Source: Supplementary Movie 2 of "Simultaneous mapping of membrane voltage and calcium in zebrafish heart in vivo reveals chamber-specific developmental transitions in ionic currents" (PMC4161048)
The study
The authors built CaViar, a fusion of the far-red voltage indicator Arch(D95N) and the green calcium indicator GCaMP5G, and expressed it in heart muscle of transgenic zebrafish (cmlc2 promoter) to record both signals in the living embryonic heart with a modified spinning disk confocal microscope.

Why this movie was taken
It is part of the basic description of dual imaging in an intact embryo without ion channel blockers, at about 4 days post fertilization (102 h in the text). Blebbistatin was used to stop contraction. It shows one optical section of the heart, containing atrium and ventricle (not labelled in the frames). Two panels show the same section: left, red-yellow over grey, most likely voltage (brighter when the membrane depolarizes); right, cyan over grey, most likely calcium (brighter when calcium rises). Panel identity is inferred from the colours. Printed clock 0.00 to 1.65 s, apparently about 0.05 s per distinct frame; some frames are repeats. Scale bar 50 µm.

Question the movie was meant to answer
Where and when do the voltage and calcium signals change across the heart, and how do the two compare?

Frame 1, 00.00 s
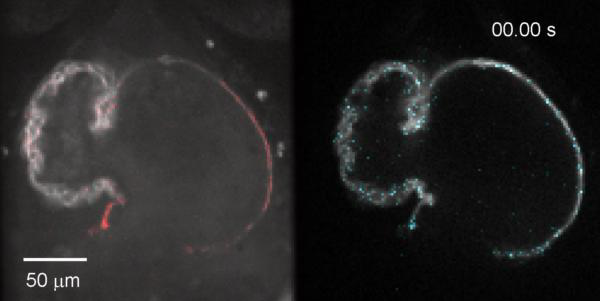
This is a two-chambered embryonic heart whose muscle cells carry CaViar, so each cell reports its membrane voltage and its cytosolic calcium together. The thick, irregular wall, probably beginning to trabeculate, identifies the ventricle; the thin sheet around the larger cavity is the atrium. They meet at the atrioventricular canal, where the muscle folds inward on both sides of the opening. The thin strand below the lower fold is probably more atrial wall.

In zebrafish hearts, pacemaker cells at the venous inflow normally start each beat. Depolarization passes through gap junctions across the atrium, slows at the canal, then excites the ventricle. It opens L-type channels, and the calcium that enters, with some store release, normally drives contraction. Blebbistatin blocks myosin, leaving this signalling to be followed without movement.

The atrium appears to be starting an action potential: voltage signal is already strong in the lower strand, only weak along the outer wall, and absent from the roof near the canal. The ventricle shows only faint, patchy signal and is probably near rest. Calcium signal is scattered specks, many likely noise, with slight clustering at the lower atrial ends. That fits voltage leading calcium and spread from the inflow, but one frame cannot establish order or direction.

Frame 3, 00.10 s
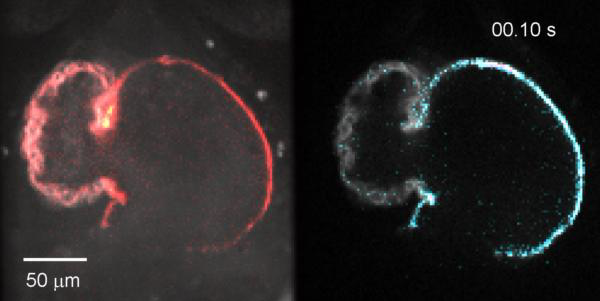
The action potential has crossed the atrioventricular canal and excited the ventricle, while calcium has risen only in the atrium. Voltage signal filled the atrial roof up to the canal by 0.05 s, with the ventricle still silent; by 0.10 s the whole ventricular wall is at least partly depolarized. This order supports the spread from the inflow side suggested earlier. The pause fits slow conduction through weakly coupled canal muscle, which lets the atrium empty first in a beating heart. The ventricle lit up within one 0.05 s step, but unevenly: both canal folds are strongest and the lower wall is weakest and patchy. This suggests that excitation enters at the canal and that the lower wall is caught a little behind, although one frame cannot trace the path.

Atrial calcium climbed after voltage and is now strong along the outer wall and lower strand, weaker at the upper fold. The ventricle, depolarized but still low in calcium, shows the lag most clearly; channel entry and release need time to build, and GCaMP5G's own response probably adds delay. The lower strand's voltage is already fading, perhaps early repolarization. The intense upper fold may also reflect densely packed membrane and overlapping atrial muscle rather than greater depolarization.

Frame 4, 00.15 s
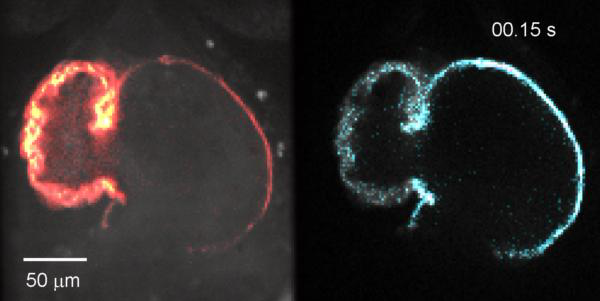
The ventricle is now fully into its action potential while the atrium is repolarizing, so the two chambers are in opposite phases. Ventricular voltage signal climbed well above its 0.10 s level all around the wall, so the earlier frame probably caught the upstroke part-way, blurred by exposure time and Arch(D95N)'s slow response. Atrial voltage has faded in the roof, outer wall and lower strand, as expected when calcium channels inactivate and potassium current takes over.

Atrial calcium nevertheless stays high as voltage falls, because cytosolic calcium must be pumped back into stores or out of the cell, and GCaMP5G also releases it slowly. In the ventricle, calcium is just starting to rise, with sparse signal around the wall. It is much stronger in both canal folds, which fits canal muscle being excited before the chamber wall. The upper fold remains brightest for voltage even with the whole ventricle depolarized, consistent with dense membrane there.

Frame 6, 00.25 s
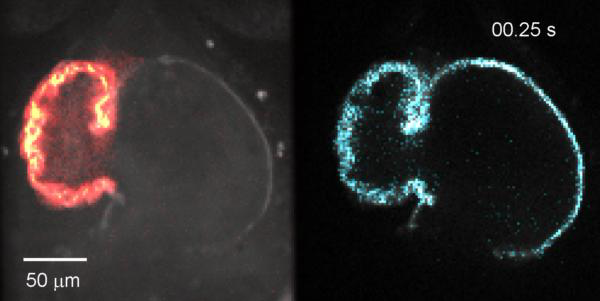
The ventricle holds its action potential in a plateau while calcium builds up inside its cells, and the atrium has finished repolarizing. Ventricular voltage signal stays strong around the whole wall for the full 0.1 s, whereas atrial voltage was nearly gone by 0.20 s and is now absent. The atrial action potential is therefore much the shorter, probably because its potassium currents outweigh calcium current sooner.

Ventricular calcium rose in steps from sparse to dense around the wall. The outer wall is close to full at 0.25 s while the lower wall, weakest in voltage at 0.10 s, still trails, so calcium entry there probably follows a slightly later activation. Otherwise the rise fits near-synchronous excitation followed by sustained L-type entry, with some store release.

Atrial calcium is beginning to fall, unevenly. The lower strand had lost most of its signal by 0.20 s, almost together with its voltage, and the roof beside the canal is thinning, while the outer wall remains high. Along the outer wall clearance thus trails repolarization by at least 0.1 s, part of it probably slow GCaMP5G decay. The upper fold no longer outshines the outer ventricular wall in voltage, so its earlier prominence probably reflected earlier excitation as well as dense membrane.

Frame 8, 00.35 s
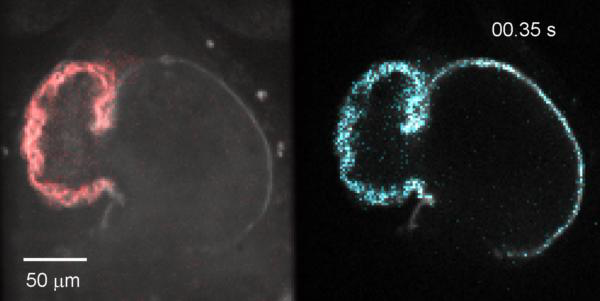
The ventricle is leaving its plateau and beginning to repolarize, while its calcium has just reached its peak. Ventricular voltage signal slipped slightly by 0.30 s and dropped clearly by 0.35 s, but not evenly: the tips of both canal folds fall furthest and the outer wall keeps the most. Canal muscle was also ahead during the upstroke, so repolarization roughly follows activation there. The diffuse signal over the cavity, probably out-of-focus light from wall above and below, fades too, suggesting that muscle outside this section is repolarizing as well. L-type current is probably waning while delayed potassium current, in zebrafish ventricle largely carried by hERG-type channels (PMC7844309), takes over. The ventricle has stayed depolarized for about 0.25 s, and some signal remains.

Ventricular calcium kept climbing in the lower wall until about 0.30 s and by 0.35 s has started to slip in the outer wall, so removal is just overtaking entry. The ventricle thus repeats the atrium's sequence: voltage falls first.

Atrial calcium keeps declining, now along the outer wall too, and the lower strand is nearly at baseline. With atrial voltage still absent, this is continued clearance without new entry.

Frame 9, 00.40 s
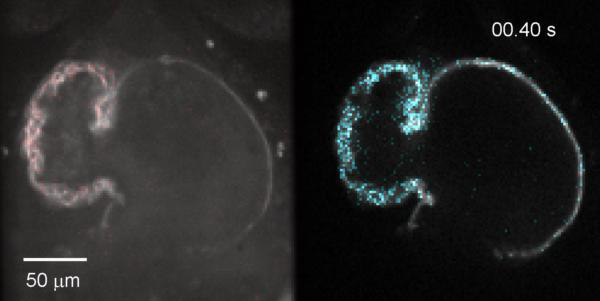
The ventricle has gone through most of its repolarization in this single 0.05 s step, much faster than its slow slide off the plateau. Voltage signal collapsed around the whole wall, leaving about a tenth of its peak along the outer wall and almost nothing at the ends of the canal folds. This continues the order seen at 0.35 s, with canal muscle, excited first, also recovering first. The acceleration is typical of hERG channels, which recover from inactivation as voltage falls and pass more potassium current, joined by inward rectifier current near rest. Gap junctions probably help keep the cells in step.

Ventricular calcium is now clearly draining: the wall has lost roughly 40% of its peak signal, against about 90% for voltage. The upper fold looks denser but has lost a similar share, so its earlier electrical recovery brings no clearly earlier clearance. As in the atrium, removal outlasts the electrical event, and the indicator's slow decay probably exaggerates the gap.

Atrial calcium continues to drain, with the roof and outer wall dimmer and the lower strand at baseline.

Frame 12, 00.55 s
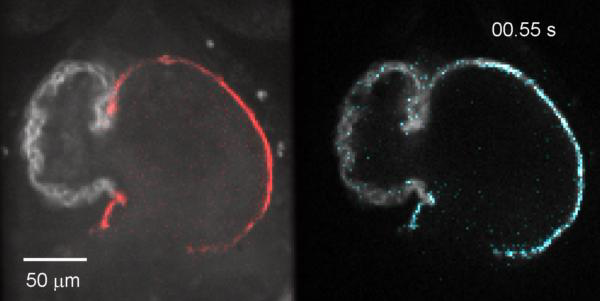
The atrium has begun to depolarize again, and its first steps are now visible. At 0.45 s voltage signal appears at both lower atrial ends, the probable inflow, clearest in the lower strand. The movie then returns to its opening: the frames at 0.50 and 0.55 s are those of 0.00 and 0.05 s shown again, identical down to the noise. They join smoothly onto 0.45 s, so the recording is best read as one cycle played in a loop, about 0.5 s long, or about 120 beats per minute. It cannot show whether the next real beat follows the same course.

Read as a cycle, depolarization starts at the lower ends, fills the strand while the outer wall is only weakly active, then takes the outer wall almost together and reaches the roof and canal edge last. Spread along the roof is only a few millimetres per second, probably limited by sparse gap junctions and small cells.

Atrial calcium follows the same order, starting at the lower ends. The ventricle remains unexcited while the canal delays the signal. Its calcium, about a third of peak at 0.45 s, is down to scattered specks in the 0.50 s frame, so uptake and extrusion have nearly restored rest.

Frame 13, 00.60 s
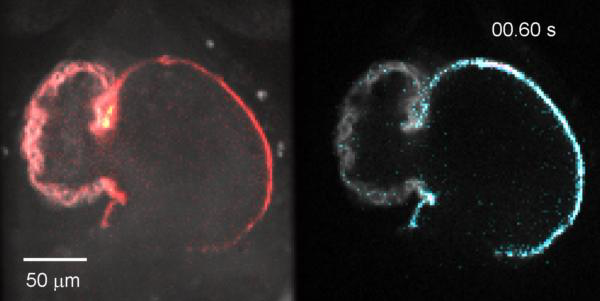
The ventricle is shown being excited across the atrioventricular canal, in the same recorded cycle as at 0.10 s, so this is not a second conducted beat and says nothing about one-to-one conduction. The repeat does make the canal delay easier to read. In the preceding view, excited atrial muscle filled its side of both folds while ventricular muscle beside it was at rest; now the ventricle has fired. In the lower fold this step takes roughly one frame interval over about 20 µm, far slower than the few millimetres per second along the atrial roof. In other zebrafish work, canal muscle expresses gap junction proteins whose mammalian counterparts conduct poorly (PMC8558220), which would produce such a delay.

Voltage signal is strongest in both folds, as expected if excitation enters there, though atrial muscle overlaps in the upper fold. The ventricle is depolarized while its calcium remains at scattered specks. Atrial calcium has spread along the outer wall, strand and roof into the upper fold. The strand's voltage is already weakening, so the earliest-excited atrial muscle begins to repolarize first while its calcium is still high.

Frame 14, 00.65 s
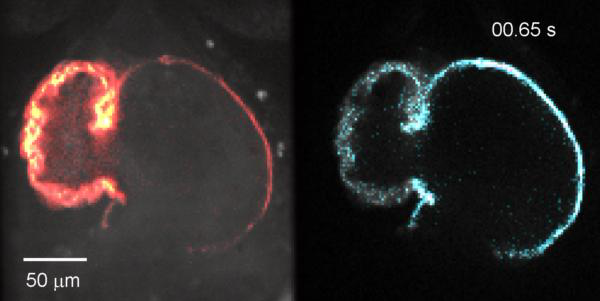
The ventricle completes its upstroke while the atrium repolarizes; this is the 0.15 s state replayed, not a new beat. Voltage signal is strong around the whole ventricular wall and in the diffuse glow over its cavity, so muscle outside the section is probably depolarized too.

Atrial voltage has dropped most in the lower strand, which fired first, and to roughly half its peak in the outer wall and roof, which fired later. Atrial repolarization therefore broadly follows the order of activation, with action potentials of similar length, about 0.12–0.14 s at half height, across most of the wall. Calcium stays high in all three regions, because entry has just ended and removal is slower.

Ventricular calcium is only starting to rise: sparse signal all round the wall, while both canal folds are already dense. Canal muscle leads the chamber in calcium, which fits its earlier excitation, although atrial muscle within the folds adds signal. L-type entry has probably just begun in the wall, with GCaMP5G's response adding to the lag.

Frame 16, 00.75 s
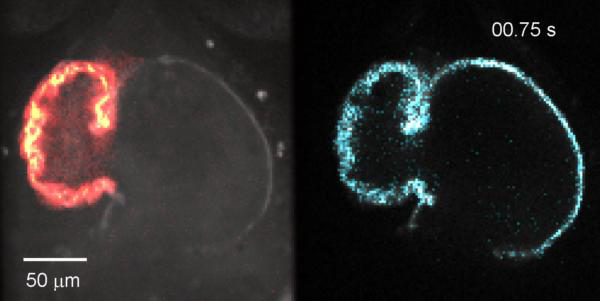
The ventricle holds a plateau while its calcium builds, and the atrium has repolarized, in the same recorded states as 0.20 and 0.25 s. Ventricular voltage stays strong around the whole wall for this 0.1 s, so L-type entry can probably continue while calcium rises from sparse to dense. The rise is uneven: the outer wall is ahead, the upper wall slightly behind it, and the lower wall still catching up at the end of the interval. The lower wall was also least depolarized during the upstroke, so its calcium lag probably reflects a small activation delay. A replay cannot test this against noise.

Atrial voltage is nearly gone from the first of these frames, leaving a sharp border in the lower fold between depolarized ventricular muscle and repolarized atrial muscle. The plateau does not visibly re-excite the atrium, probably because of refractoriness and weak canal coupling.

Calcium remains high on both sides of that border at first. Elsewhere in the atrium it is clearing, almost completely in the lower strand, less in the roof near the canal, and least along the outer wall.

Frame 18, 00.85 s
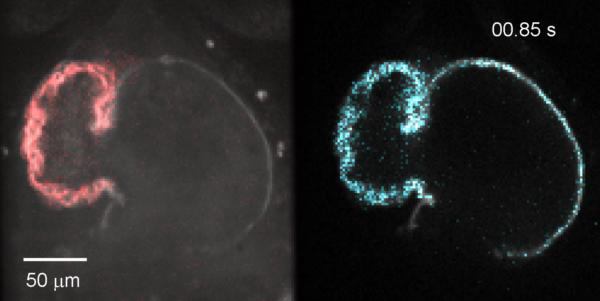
The ventricle is sliding off its plateau, about 0.25 s after excitation. These are the 0.30 and 0.35 s frames of the same cycle, so they cannot show whether the duration is constant from beat to beat. The order within the cycle is clear enough to describe: the tips of both canal folds have already lost signal in the first frame while the outer wall stays strong, and by the second they are near a third of their peak while the outer wall keeps about half. Canal muscle was ahead on the upstroke and reaches half repolarization some 0.02–0.03 s before the outer wall, less than one frame step. Outward potassium current is probably overtaking waning L-type current.

Ventricular calcium is at its peak in the first frame and starts to decline in the second, most clearly in the outer wall. Voltage has by then fallen to half or less, so calcium removal begins late, and GCaMP5G's slow decay probably hides its true start. Atrial calcium keeps draining without new excitation: the roof and outer wall dim, and the lower strand is close to baseline.

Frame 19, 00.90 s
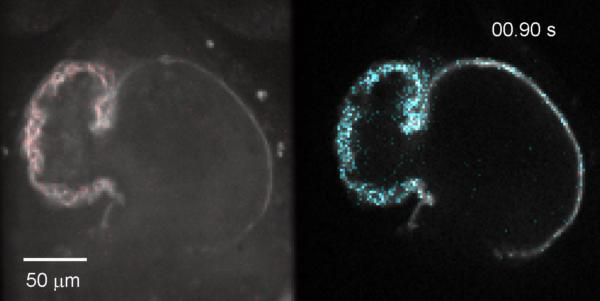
The ventricle completes most of its repolarization within one 0.05 s step. This is the 0.40 s frame replayed, so it adds no independent support for the pattern. The small remnant lies along the outer and upper walls, while the lower wall and the ends of the canal folds are almost silent. Together with the preceding frames this favours canal-end muscle recovering first and the outer wall last. Delayed potassium current is probably accelerating the fall.

Ventricular calcium is well into its decline, with gaps opening around the wall. The upper fold still looks dense, but it started denser, partly because atrial and ventricular layers overlap there, and its share of calcium lost is close to that of the wall. Calcium clearance there therefore does not run ahead with the early voltage recovery.

The atrium remains electrically silent. Its calcium is at baseline in the strand and lower inflow end, low in the roof by the canal, and lingers faintly along the outer wall.

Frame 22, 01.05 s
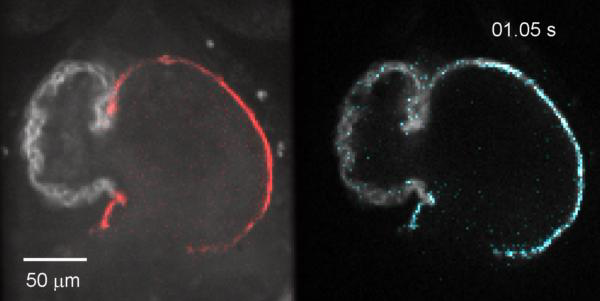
The atrium is shown starting its impulse at the inflow. These are the 0.45, 0.00 and 0.05 s frames of the one recorded cycle, not a third beat. Signal first appears at both lower atrial ends, but they are not level: in the next frame the short strand is already strongly depolarized, while the far end and outer wall have only weak signal. The strand side therefore lies nearer the origin, at least within this section. Isl1-positive pacemaker cells form a ring at the zebrafish sinoatrial junction (PMC3473062), but by 3 days the leading site is reported to be confined to one quadrant of it (PMC8733579). An off-centre leading site would fit the uneven start.

Depolarization then fills the outer wall and reaches the roof and canal edge. The strand is excited almost up to the lower fold a frame before, and its canal end is strongly excited by 1.05 s, yet the ventricle is still silent. The wait therefore includes a true canal delay, beyond travel time along the longer outer route.

Atrial calcium follows from the same ends and lags in the roof. Ventricular calcium goes from about a third of peak to scattered specks, continuing a decline already under way through repolarization.

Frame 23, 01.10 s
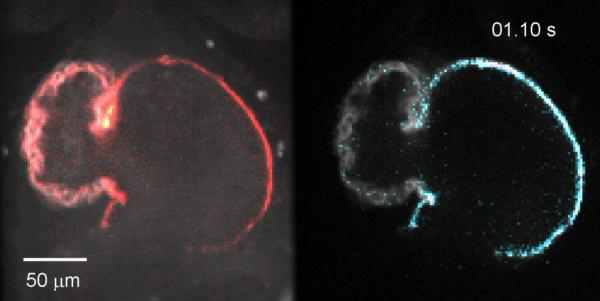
The atrial action potential crosses the canal and excites the ventricle, in a replay of 0.10 s; conduction of successive beats therefore remains untested. In the frame before, depolarization filled the atrial side of both folds but stopped at resting ventricular muscle. One step later the whole ventricular wall carries signal. The atrial edge of the lower fold and the ventricular muscle beside it are separated by about as much time as the whole length of the atrial roof and outer wall needs, so the canal is clearly the slow part of the route.

Voltage signal peaks where the atrial and ventricular layers of the upper fold meet, so excited membrane from both layers probably adds to the effects of early firing and membrane density. The lower wall is patchier than both the lower fold beside it and the more distant outer wall. It is probably slightly later in its upstroke, which means that excitation did not reach the outer wall simply by running along the lower wall.

Ventricular calcium remains at scattered specks. Atrial calcium now extends along the roof into the upper fold, while voltage is already fading in the lower strand.

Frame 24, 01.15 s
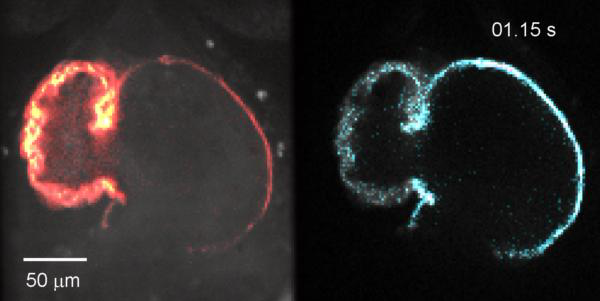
The ventricle completes its upstroke while the atrium repolarizes, the 0.15 s state of the same cycle shown again. Voltage signal has climbed around the whole ventricular wall, and in the upper fold the peak widens from one spot to most of the fold. The lower wall, behind a frame earlier, has now caught up to about 90% of its own maximum, as the outer wall has. Its earlier patchiness was therefore mainly lateness; the slightly lower brightness that remains may reflect less membrane in focus.

Atrial voltage fades in the strand, roof and outer wall, and the faint glow over the atrial cavity weakens, so atrial muscle outside the section is probably repolarizing too. Calcium does not move uniformly with it: signal thickens in the roof toward the canal while thinning at the lower inflow end and at the bottom of the strand. Late-excited cells are apparently still filling as early ones begin clearing.

Ventricular calcium is just rising, sparse in the wall but dense in both folds, as expected if canal muscle leads, with overlapping atrial muscle contributing.

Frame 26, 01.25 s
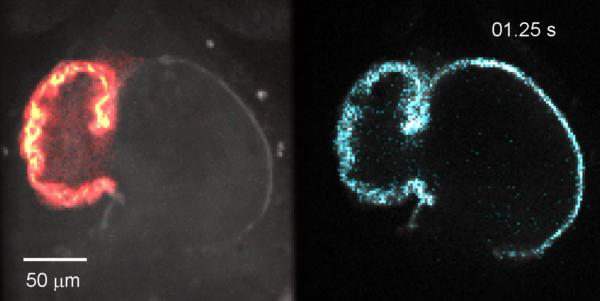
The ventricle holds its plateau while calcium builds, and the atrium has repolarized; these are the 0.20 and 0.25 s frames again. The later filling of the lower wall with calcium is therefore the same observation as before, not a confirmation. It follows the same wall's late upstroke, which makes a small activation delay the likeliest reason.

A faint voltage haze beside the roof, just outside the upper groove, persists after the atrial wall falls silent and grows to its peak at 1.25 s, one frame after the ventricular wall. It therefore follows late ventricular timing and probably comes from out-of-focus outflow muscle. The paper's whole-heart view shows an outflow tube at the corresponding place, whose far end is activated after most of the ventricle.

Atrial calcium drains from the lower strand almost completely, while the outer wall dims only slightly. Both carry the same indicator, so slow GCaMP5G decay alone cannot explain the outer wall's persistence. Later activation cannot either: the outer wall fires at most about 0.05 s after the strand but holds its calcium some 0.15 s longer. Slower removal or a larger calcium load is more likely.

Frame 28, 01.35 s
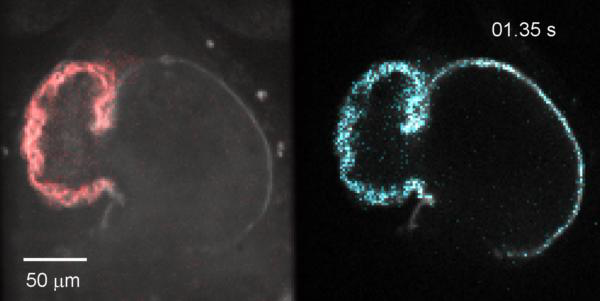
The ventricle slides off its plateau, about 0.25 s after excitation, in the replayed 0.30 and 0.35 s frames; a steady duration over several beats cannot be claimed. Voltage signal slips first at the tips of the canal folds, while the outer wall stays strong; by 1.35 s the whole wall has dropped. Because the outer wall fired only about 0.01–0.02 s after the folds but keeps its voltage somewhat longer, its action potential is probably a little longer too. Waning L-type current and growing delayed potassium current probably drive the decline.

The haze beside the atrial roof weakens but outlasts most of the glow over the ventricular cavity. It also rose later than the ventricular wall, so outflow-end muscle that fires and recovers late is a reasonable source, though the signal is near noise.

Ventricular calcium is at its peak and then begins to slip, so clearance starts only as voltage is already falling. Atrial calcium drains further: the lower strand is at baseline, the roof nearest the canal is dimmer, and the outer wall retains a fading residue.

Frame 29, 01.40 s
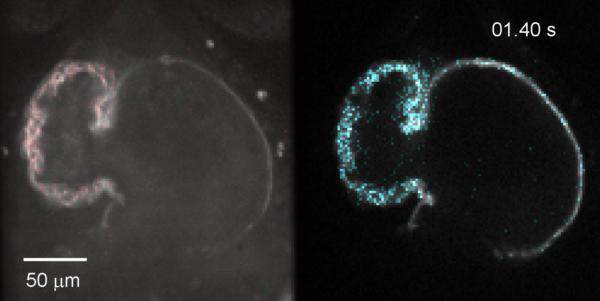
The ventricle completes most of its repolarization within this one 0.05 s step, the 0.40 s frame of the same cycle. Voltage signal drops around the whole wall, with the remnant clearest along the outer wall and little left at the ends of the canal folds. The upper fold was the brightest region during the upstroke, so sparse membrane cannot explain why it is now dimmer than the outer wall. Canal muscle probably recovers first because it fired first and has a slightly shorter action potential, as hERG-type current accelerates the fall. The haze beside the atrial roof has vanished. Such a faint, out-of-focus signal would drop out before a bright wall, so this does not settle when the outflow muscle, its probable source, recovers.

Ventricular calcium is draining around the wall, with roughly 60% of the peak left. The upper fold stays dense but has lost about the same share, so early electrical recovery brings no clearly earlier calcium clearance. The atrium remains electrically silent and its calcium approaches baseline, with a fading residue along the outer wall.

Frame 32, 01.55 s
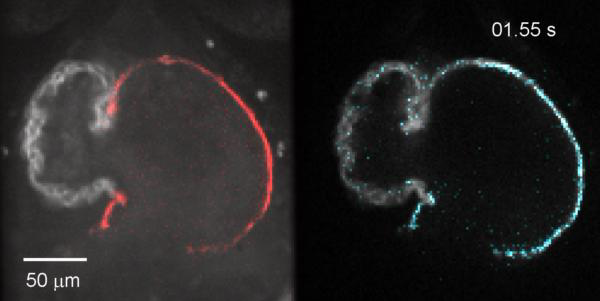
The atrium begins depolarizing at the inflow while the ventricle rests and clears calcium; these are the 0.45, 0.00 and 0.05 s frames once more. The identical route is a property of the loop and cannot show that the pacemaker is stable. Within the cycle, signal appears at both lower atrial ends, the short strand fills first, the outer wall follows nearly as a whole, and the roof and canal edge come last. Atrial calcium had only just neared baseline; it rises first at the lower ends and still lags in the roof, as expected if depolarization triggers entry.

Ventricular calcium has been falling fairly evenly since 1.35 s, from about 60% of peak at 1.40 s to a third at 1.45 s and specks at 1.50 s. Most of this happens after voltage has returned to rest, leaving uptake and extrusion little opposed by entry. Extrusion is probably important, since entry across the cell membrane is thought to supply most of the zebrafish calcium transient, although this is debated (PMC8733579). At 1.45 s the canal folds and the walls hold similar shares of their peak calcium, so canal muscle gains calcium first but does not clearly keep it longer. The ventricle remains unexcited at 1.55 s, consistent with the canal delay.

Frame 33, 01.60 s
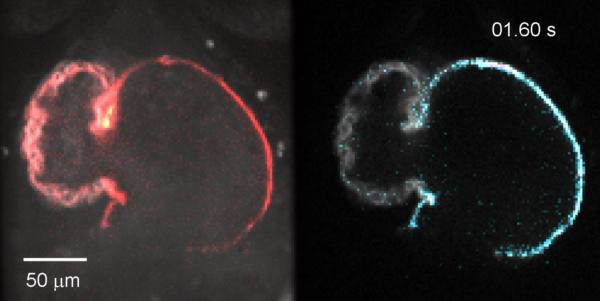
The ventricle is shown being excited across the canal for the last-but-one time in the loop; it is again the 0.10 s frame, so neither a fourth impulse nor a steady rhythm is demonstrated. In the frame before, excited atrial muscle in both folds bordered resting ventricle; now voltage signal covers the whole ventricular wall. It peaks where the upper fold's layers meet and is patchy in the lower wall.

If excitation entered only at the folds and followed the wall, it would travel about 120 µm to the outer wall within one step, a few millimetres per second and similar to the atrium. The lower wall, however, is nearer to the canal yet less depolarized than the outer wall, so at least part of the excitation probably arrives through muscle outside this section. A conduction speed for the ventricle cannot be read from it. The pause at the canal still stands.

Ventricular calcium stays at specks, again lagging voltage, while atrial calcium has filled the roof and reached the upper fold. Voltage is already weakening in the lower strand, where excitation came early and calcium is still high.

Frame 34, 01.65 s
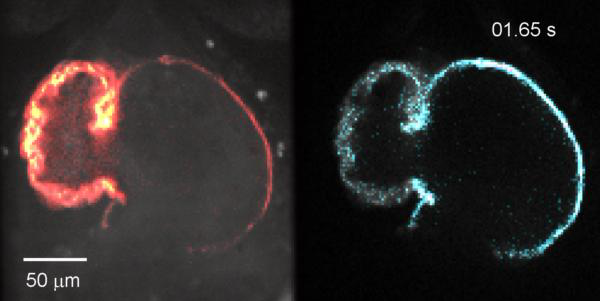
The ventricle completes its upstroke while the atrium repolarizes, the 0.15 s state shown again, so the matching times at 0.65, 1.15 and 1.65 s are one observation and not a held rhythm. Voltage signal is high around the whole ventricular wall and over its cavity. The lower wall has caught up from its late start and is only slightly weaker than the outer wall, perhaps because less membrane is in focus there.

Atrial voltage fades most in the strand, where excitation began, and to about half in the roof and outer wall. Calcium stays high in the roof and outer wall and is thinning at the lower inflow end and the bottom of the strand.

Ventricular calcium is just starting, sparse in the wall but dense in both folds. Atrial muscle lies within those folds and adds signal, so part of the canal's apparent calcium lead may be atrial; the ventricular side of the lower fold also brightens, however, so some lead is probably real. In both chambers, then, voltage rises and falls before calcium, as expected if depolarization triggers calcium entry and slower removal follows.

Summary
Heart muscle cells pass depolarization from cell to cell, and each cell's depolarization probably opens L-type channels that raise calcium. Blebbistatin was used to stop contraction, so the signalling can be followed without movement; in other zebrafish larvae, stopping contraction slows the heart and raises calcium (PMC11118826), so absolute values may be altered. The movie contains one 0.5 s cycle of ten distinct frames, which is then replayed; every later "beat" is the same data. Its end joins its start smoothly, suggesting about 120 beats per minute.

Within that cycle, depolarization begins at 0.45 s at both lower ends of the atrium, probably the inflow, and continues at 0.00 s, strongest in the lower strand. The outer wall follows almost as a whole, and the roof and canal edge are reached by 0.05 s. After a pause at the canal, the ventricle depolarizes at 0.10 s, most in the canal folds and least in the lower wall.

The atrium repolarizes by 0.20 s, after about 0.12–0.14 s at half height. The ventricle holds a plateau, slides off it about 0.25 s after excitation, canal folds first, and mostly repolarizes by 0.40 s. Ventricular calcium builds during the plateau, peaks near 0.30 s, keeps roughly 60% of its peak at 0.40 s, and falls to specks by the start of the next cycle, presumably through store uptake and extrusion.

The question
Voltage changes first in the atrium, from the lower ends to the roof, then in the ventricle; calcium follows the same chamber order. By interpolation, calcium trails voltage at half rise by less than one 0.05 s step in most of the atrium and by about 0.07–0.09 s in the ventricular wall, where it also outlasts repolarization. The movie answers this clearly for chamber order and for voltage leading calcium (0.10, 0.15, 0.40 s), and for spread from the atrial inflow to the roof (0.45, 0.00, 0.05 s). It answers only partly for exact delays, spread within the ventricle and true calcium kinetics, because sampling is coarse, the display hides weak signal, the indicators are slow and uncalibrated, and panel identity is inferred. It does not answer whether beats are regular, conducted one-to-one or reproducible, because only one cycle is shown; whether that cycle is one beat or an average is not stated.

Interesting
1. The canal folds lose voltage before the outer ventricular wall (0.30, 0.35 s), yet the upper fold loses calcium in step with the wall (0.40, 0.45 s). Canal muscle may have a shorter action potential with no shorter calcium transient, but atrial muscle overlaps there. The voltage order is fairly certain within this cycle, the cause uncertain. Faster volumetric imaging over many separate beats, with cell-resolved traces, would test it.

2. Atrial calcium falls almost with voltage in the lower strand (0.20 s) but persists along the outer wall (0.25–0.35 s), although the two fire within about 0.05 s. Later activation is too small to explain this, so regional differences in calcium load, uptake or extrusion are more likely. I am moderately confident the difference is real. A faster indicator with SERCA or exchanger inhibition would separate these.

3. Both lower atrial ends show the first signal (0.45 s), but the strand side is far ahead at 0.00 s. Isl1-positive pacemaker cells form a ring in zebrafish (PMC3473062), while the leading site is reported to be confined to one quadrant by 3 days (PMC8733579). An off-centre leading site would fit; the section cannot prove it. Fast imaging of the whole inflow with an Isl1 marker, plus local laser ablation, would test it.

